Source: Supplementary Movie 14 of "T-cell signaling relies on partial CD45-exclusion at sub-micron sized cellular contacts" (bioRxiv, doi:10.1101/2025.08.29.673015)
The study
The authors film human primary CD8+ T cells meeting living monolayers of U-2 OS osteosarcoma cells, and study the contacts between them and early signalling.

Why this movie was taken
It follows contact formation and calcium together. The U-2 OS cells express the integrin ligand ICAM-1 and present a low density (about 1 per µm²) of N-Med ImmTAC, a bispecific protein used as a T-cell receptor ligand. Panels, left to right: CD58 (HaloTag with JF549, on the U-2 OS cells; local accumulation is used to mark close contacts), CD45 (antibody label, T-cell surface marker), overlay (CD58 cyan, CD45 magenta), calcium (Fluo-4 in the T cells, brighter when cytosolic calcium rises) and brightfield. Epifluorescence widefield; fluorescence is probably shown as maximal-intensity projections of a focal stack. The printed clock runs 00:00 to 03:00, read as min:s, about 20 s per distinct frame. Scale bar probably 5 µm, as in the matching figure.

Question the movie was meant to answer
How do CD58 distribution and T-cell calcium behave over time during the interaction, and how are they related?

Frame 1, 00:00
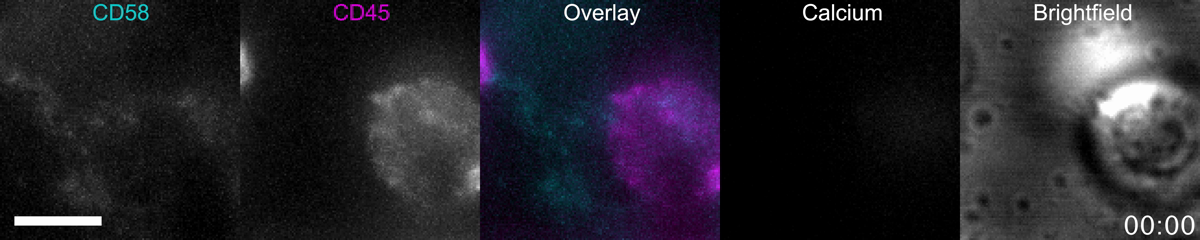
A primary CD8+ T cell is beginning its inspection of a U-2 OS monolayer, apparently before strong signalling. In other work, T-cell microvilli probe through the glycocalyx, T-cell CD2 binds CD58 and LFA-1 binds ICAM-1. CD2-CD58 pairs hold the membranes roughly 14 nm apart, so CD58 gathers where they form, while the bulky phosphatase CD45 tends to be squeezed out. ImmTAC should engage the TCR-CD3 complex in these gaps. With less CD45 nearby, Lck phosphorylation can persist, and ZAP-70, LAT and PLCγ1 then produce IP3, which empties ER calcium stores and opens Orai channels. The experiment asks how this calcium response relates to close-contact growth when ligand is scarce.

At 00:00 the T cell is still rounded in brightfield. CD45 covers its surface, with an uneven, finely protruding margin that is probably ruffles or microvilli, and no clear CD45-depleted zone. CD58 is faint and patchy across the U-2 OS membrane, including away from the T cell, with no distinct cluster beneath it, so no close contact is yet evident, although tiny ones could escape widefield resolution. Fluo-4 is barely above background, consistent with resting cytosolic calcium; dim dye loading cannot be excluded until it brightens.

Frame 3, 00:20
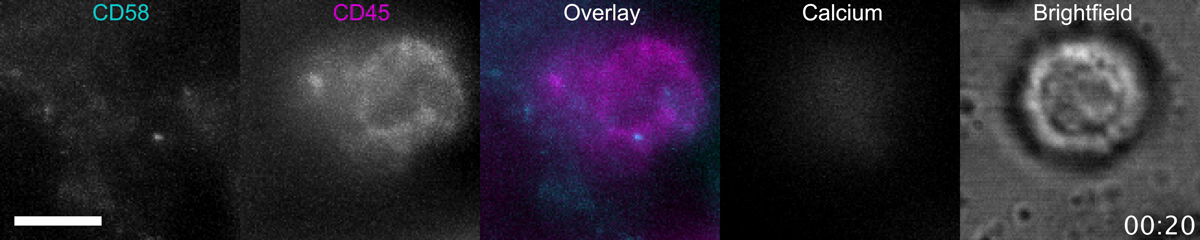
The T cell has moved about 4 µm over the monolayer and may now be making its first CD2-CD58 close contact. A single compact CD58 punctum, absent at 00:00, stands out from the patchy U-2 OS background near the edge of the T cell's CD45 signal. A microvillus or ruffle tip probably reached the target membrane there, letting CD2 trap diffusing CD58 within seconds; a chance CD58 cluster or vesicle remains possible until the spot persists or grows.

CD45 is dimmer in the middle of its outline, but CD58 does not fill that region, so this is probably cell shape rather than exclusion from a large contact. Any CD45-free gap at the punctum is too small to resolve. The CD45 outline also lies about 2 µm from the body seen in brightfield and Fluo-4, as expected if the cell was still drifting or crawling while the channels were recorded one after another, so the signals are not strictly simultaneous.

Fluo-4 over the still-round cell is two to three times its 00:00 level but remains dim. This could be the first calcium rising or the cell settling fully into view; in work on T cells on artificial bilayers, a rise had to reach threefold over baseline to count as triggering [PMC10036606]. Contact formation therefore appears to be starting before strong signalling, though not clearly before any calcium change.

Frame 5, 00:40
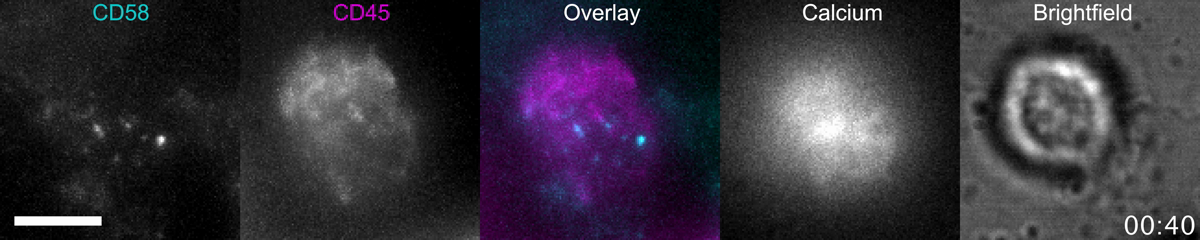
The T cell has triggered: cytosolic calcium rises strongly between 00:20 and 00:40, with Fluo-4 climbing more than fivefold to become bright throughout the cell, which rules out poor dye loading. The TCR-ZAP-70-PLCγ1 route has probably released ER calcium and opened Orai channels. The brightest central region may be thicker cytoplasm or the nucleus, so it does not locate the source.

The first CD58 punctum has persisted and roughly doubled in brightness at nearly the same place, supporting a real CD2-CD58 close contact. Several smaller puncta have joined it beneath the T cell, suggesting that more protrusions have reached the U-2 OS membrane. CD45 has reorganised, brighter and ruffled on one side and dimmer on the other, but exclusion at individual puncta remains unresolved.

Thus the calcium response accompanies a few tiny contacts, covering under 1 µm² in all, before any large CD58-rich interface forms. This fits bilayer experiments in which a handful of close contacts sufficed for calcium release [PMC10036606]. The first punctum preceded the main rise; whether the newer ones did is hidden within this 20 s gap.

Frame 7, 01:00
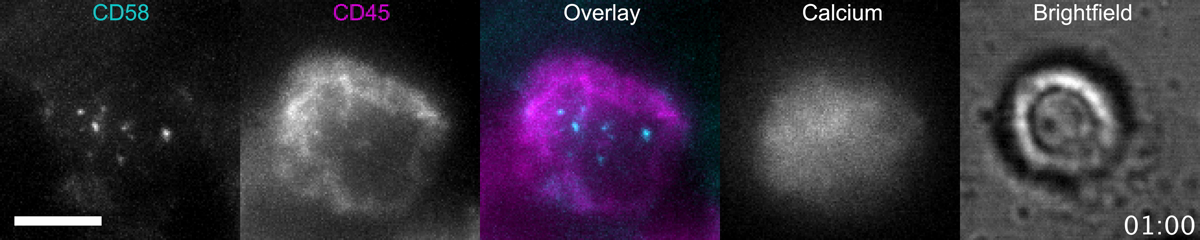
The T cell's calcium response has passed an early peak while its contacts hold and sharpen. Fluo-4 falls by about a third from 00:40 but stays well above its starting level. SERCA and plasma-membrane pumps are probably clearing the first burst of ER calcium while Orai entry sustains the rest; one drop cannot separate a plateau from an oscillation. The centre stays brightest in about the same proportion as before, which fits a thicker cell centre or nucleus better than a local calcium source.

Beneath the cell, CD58 forms several sharper, separate puncta. The first persists near the cell's edge without brightening further, while some newer ones have brightened, so CD2 is probably still trapping CD58 there. Their number has barely changed and they have not merged into one interface. Cytosolic calcium is therefore falling while the contacts that accompanied its rise remain.

The T cell seems to be spreading: its CD45 outline widens, with a bright, probably ruffled band along one side. The dimmer CD45 interior is much larger than the puncta, so it still does not demonstrate exclusion at them.

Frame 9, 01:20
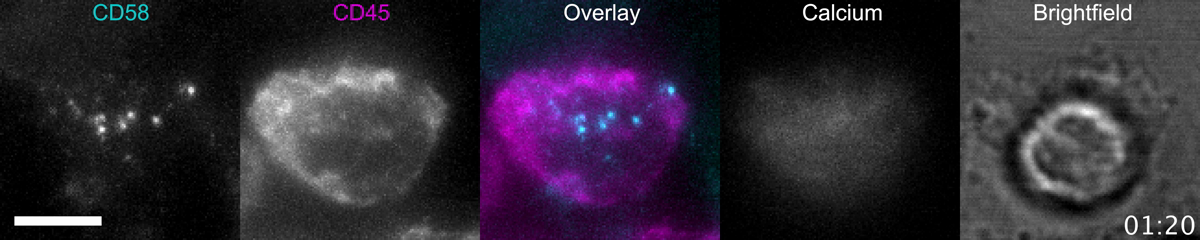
The T cell is clearing its first calcium burst while keeping and adding close contacts. Fluo-4 halves again to about a third of its 00:40 level, now dim but still above that at 00:20, so the sustained Orai plateau suggested at 01:00 looks less likely than a transient. SERCA and plasma-membrane pumps are probably outpacing release and entry, perhaps because few ImmTAC-bound receptors are signalling at this ligand density. Bleaching could contribute, and a later rise would argue against it as the main cause.

CD58 now marks more separate puncta, covering about half as much area again as at 01:00, so CD2 binding evidently grows as calcium falls. The puncta have rearranged: most lie in a loose row beneath the front half of the cell, with another at its edge. Some contacts were probably dragged by actin and others newly formed; the first punctum can no longer be identified with confidence across this 20 s gap.

The T cell has also changed shape, with CD45 now outlining a more continuous, tapered rim around a dimmer interior. Exclusion at individual puncta remains unresolved.

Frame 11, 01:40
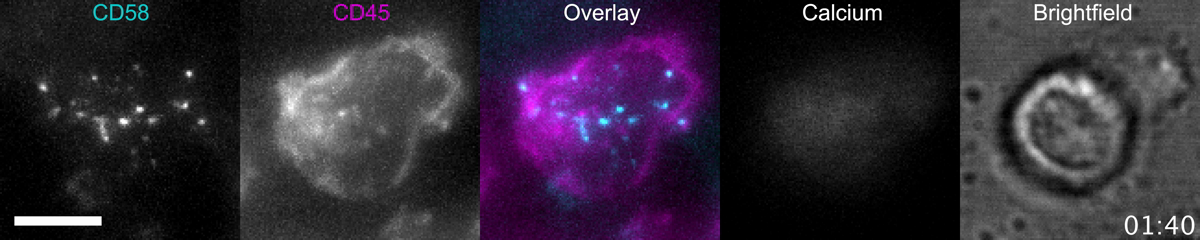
The T cell is extending its search over the U-2 OS cell and adding close contacts even as its calcium response fades. A broad CD45-outlined lobe has pushed out on one side, well beyond the rounded body seen in brightfield, so it is probably a thin, actin-driven lamella that brings fresh membrane to the target.

CD58 puncta have become more numerous and now reach both flanks of the cell, including the lobe. The loose row beneath the cell persists, and one cluster has become a short streak, perhaps through fusion of neighbouring contacts or actin-driven stretching. CD2 is probably still capturing CD58, yet no single large interface has formed.

Fluo-4 dims slightly further, so the fall is slowing towards the starting level and contact growth is not enough to keep calcium high. Signalling by few ImmTAC-bound receptors may have weakened, although bleaching or thinner cytoplasm could contribute. The CD45-dim interior spans far more than the puncta, so local exclusion remains unproven.

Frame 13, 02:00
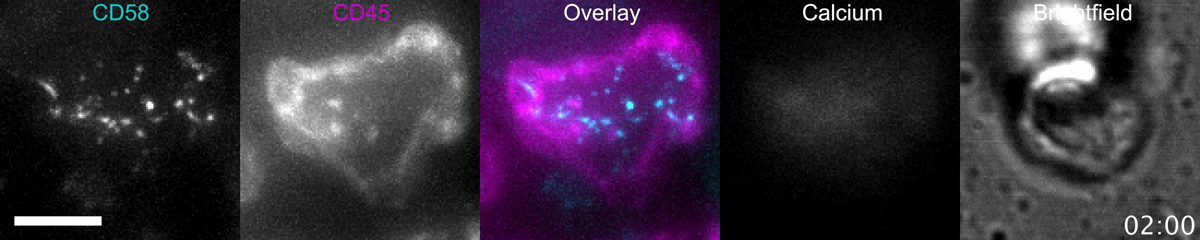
The T cell is polarising as it spreads: its CD45 outline now has a broad, thick, scalloped front, probably actin-driven ruffles, and tapers to a narrow rear. CD58 puncta have multiplied again. They lie in a band from flank to flank behind this front, with a new group in the recently extended lobe and almost none in the tapered rear. Fresh contacts therefore seem to form where membrane advances, while those toward the rear are probably released or carried forward. The short streak beneath the cell has broken up or moved, and another has appeared at one flank, so contacts remain mobile and have not merged.

Fluo-4 stays dim and nearly unchanged, so the calcium burst has essentially ended although CD2-CD58 binding continues. The CD45-dim interior still extends well beyond the puncta, leaving local exclusion unproven. In brightfield, an out-of-focus object, perhaps another cell floating above, overlaps the T cell and obscures its shape.

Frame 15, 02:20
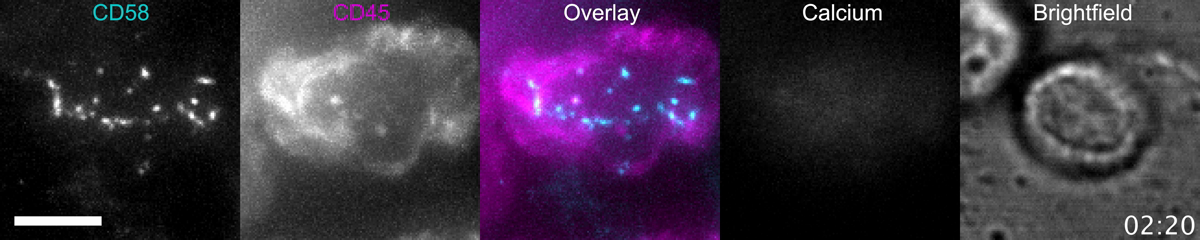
The T cell is holding and rearranging its contacts rather than adding many more. CD58 puncta now line up in a curved row from flank to flank, with short streaks at both ends. The group that had appeared in the advancing lobe has thinned, so those contacts were either released or swept back into the row by retrograde actin flow; a 20 s gap cannot tell which. A few weak puncta now lie near the former tail, so the rear is not contact-free. They still form no single interface.

CD45 shows that the tapered rear has shortened into a rounder edge, probably by myosin-driven retraction, while the front remains ruffled. The object overlapping the T cell at 02:00 now looks like a second cell that has moved to one side, and its out-of-focus CD45 may contribute to the haze on that flank.

Fluo-4 is marginally dimmer, with no second calcium rise, so stable CD2-CD58 binding still does not sustain the signal, although bleaching may add to the dimming.

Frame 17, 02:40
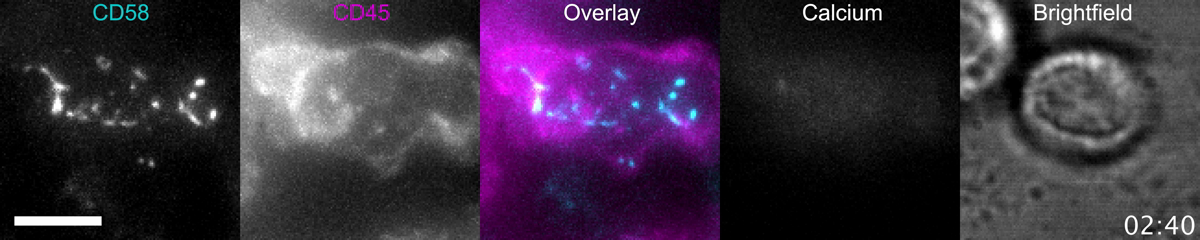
The T cell is consolidating and remodelling its contacts while its leading edge pulls back, and one flank now abuts the second cell. The broad, scalloped CD45 front has become a lower, smoother band, probably because ruffling has slowed and actomyosin is drawing the lamella in. At the flanks, CD58 puncta have lengthened or joined into brighter streaks, while the row between them is thinner and fainter. Neighbouring CD2-CD58 contacts may be fusing or being stretched along membrane folds or actin bundles, but they still form a connected interface only locally. The streak beside the second cell has grown a thin branch toward that cell, so some of its CD58 could be captured by the neighbour rather than by this T cell.

At the rear, a pair of CD58 puncta has persisted and slid slightly inward, close to a small pointed CD45 protrusion, so these contacts may be holding the membrane there as the surrounding edge retracts.

Fluo-4 through the cell holds steady rather than dimming further, which suggests bleaching is slow. A faint Fluo-4 speck sits on the streak where the two cells meet. It is too weak to call calcium release and cannot be assigned to one cell, so this reshaping of contacts brings no detectable second burst. CD45 exclusion at the individual streaks is still unresolved.

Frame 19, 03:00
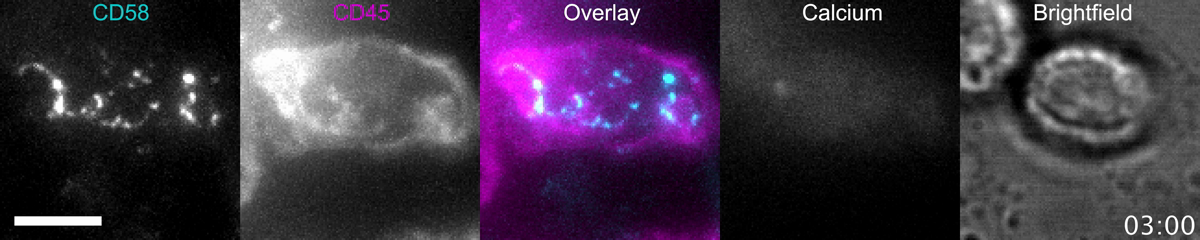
The T cell is withdrawing stray protrusions and concentrating its contacts within a compact footprint. The pointed CD45 protrusion has gone, and the pair of rear CD58 puncta has moved about 0.7 µm inward with the retracting rim and become much fainter. Myosin-driven retraction is probably drawing these contacts in and loosening their CD2-CD58 bonds, though they have not fully released. CD45 now traces a smoother, rounder edge.

At one flank a CD58 punctum has become larger and brighter, through further CD2 capture or merging with a neighbour. The streak at the opposite flank, beside the second cell, also brightens, and the curved row between them survives, still without a single interface. CD45 shows no resolvable gap at these contacts.

The second cell's Fluo-4 more than doubles, so it is probably starting a calcium response of its own. In the first cell Fluo-4 also rises slightly, by about a fifth, even on the side away from the neighbour. Haze from the neighbour or a thicker, more compact body could contribute; the signal is only a quarter of its 00:40 level, so this is not a second burst. The Fluo-4 speck where the cells meet is clearer, and could be local calcium or trapped dye in either cell. Across the movie, small contacts precede and accompany one large calcium transient, then multiply and remodel as and after it subsides. Contact formation may thus enable triggering, but CD58 accumulation alone does not set the calcium level.

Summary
The T cell inspects the U-2 OS surface through many tiny contacts. From other work, T-cell CD2 binds CD58 in these close gaps, about 15 nm deep [PMC11969063], where ImmTAC can engage the TCR; Lck, ZAP-70 and PLCγ1 then drive ER calcium release and Orai entry.

At 00:00 the cell was rounded, with no distinct CD58 cluster and Fluo-4 near background. One CD58 punctum appeared at 00:20, with Fluo-4 two to three times higher but dim. By 00:40 several puncta were present and calcium was high throughout the cell. Fluo-4 fell to about a third of that by 01:20 and a quarter by 01:40–02:00. Meanwhile the cell spread behind a CD45-rich, probably actin-driven front, and its contacts multiplied. They formed a loose row from 01:20, clearly curved with flank streaks by 02:20, as a second cell settled against one flank. The front drew in at 02:40, and by 03:00 the rear contacts had faded and moved in with the retracting rim. The contacts never merged into one interface, and CD45 exclusion at them was unresolved.

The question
CD58 goes from diffuse to one punctum (00:20), several (00:40), many (01:40) and then flank streaks (02:20–03:00); its clustered area grows about sixfold between 00:40 and 03:00, partly beside the second cell. Calcium makes one large transient: low at 00:00–00:20, highest sampled at 00:40, dim by 01:40. A rise of about a fifth at 03:00 is far below the first, and haze from the brightening neighbour may add to it. The first contact therefore precedes the main calcium rise, by anything up to 40 s, and later CD58 accumulation continues while calcium falls. Another movie from the same study shows the same pattern, with one CD58 spot near the calcium peak and many later. Small contacts are compatible with triggering, but CD58 accumulation does not set calcium level. The movie answers the timing of the main rise for this cell, but the relationship only partly: 20 s sampling, channels not recorded strictly together and no ligand-free control cannot prove cause. Bleaching may exaggerate the decline, but steady Fluo-4 at 02:40 and the small later rise make it unlikely to be the main reason.

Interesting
1. The contact row stays in nearly the same place on the target from 01:20 to 03:00 while the T cell changes shape. Puncta lie where diffuse CD58 was brighter before contact, more than random placement predicts, and the bare rear overlies dimmer CD58. Target CD58 supply or membrane relief may help position contacts, besides actin flow halting at a lamella boundary. Moderately sure of the pattern, unsure of the cause. Test: faster TIRF with labelled F-actin and a target membrane marker, plus Arp2/3 or myosin inhibition.

2. At 02:40–03:00 a weak Fluo-4 speck lies on the flank CD58 streak where the second cell abuts. It could be local calcium entry or compartmentalised dye in either cell, or bleed-through; the equally bright opposite flank lacks a clear speck, which argues against simple bleed-through. Low confidence. Test: a membrane-tethered calcium sensor in sparsely labelled T cells, with Orai blockade.

3. A bright CD45 spot persists inside the dim interior from 01:40 to 03:00; strong CD58 coincides with it at 02:20 and 03:00 but not clearly at 01:40, and other CD45 spots lack CD58. It could be a protrusion that later captures CD58, a membrane fold above a contact or internalised antibody. Low to moderate confidence. Test: super-resolution 3D imaging with a second membrane marker and surface-quenched CD45 label.

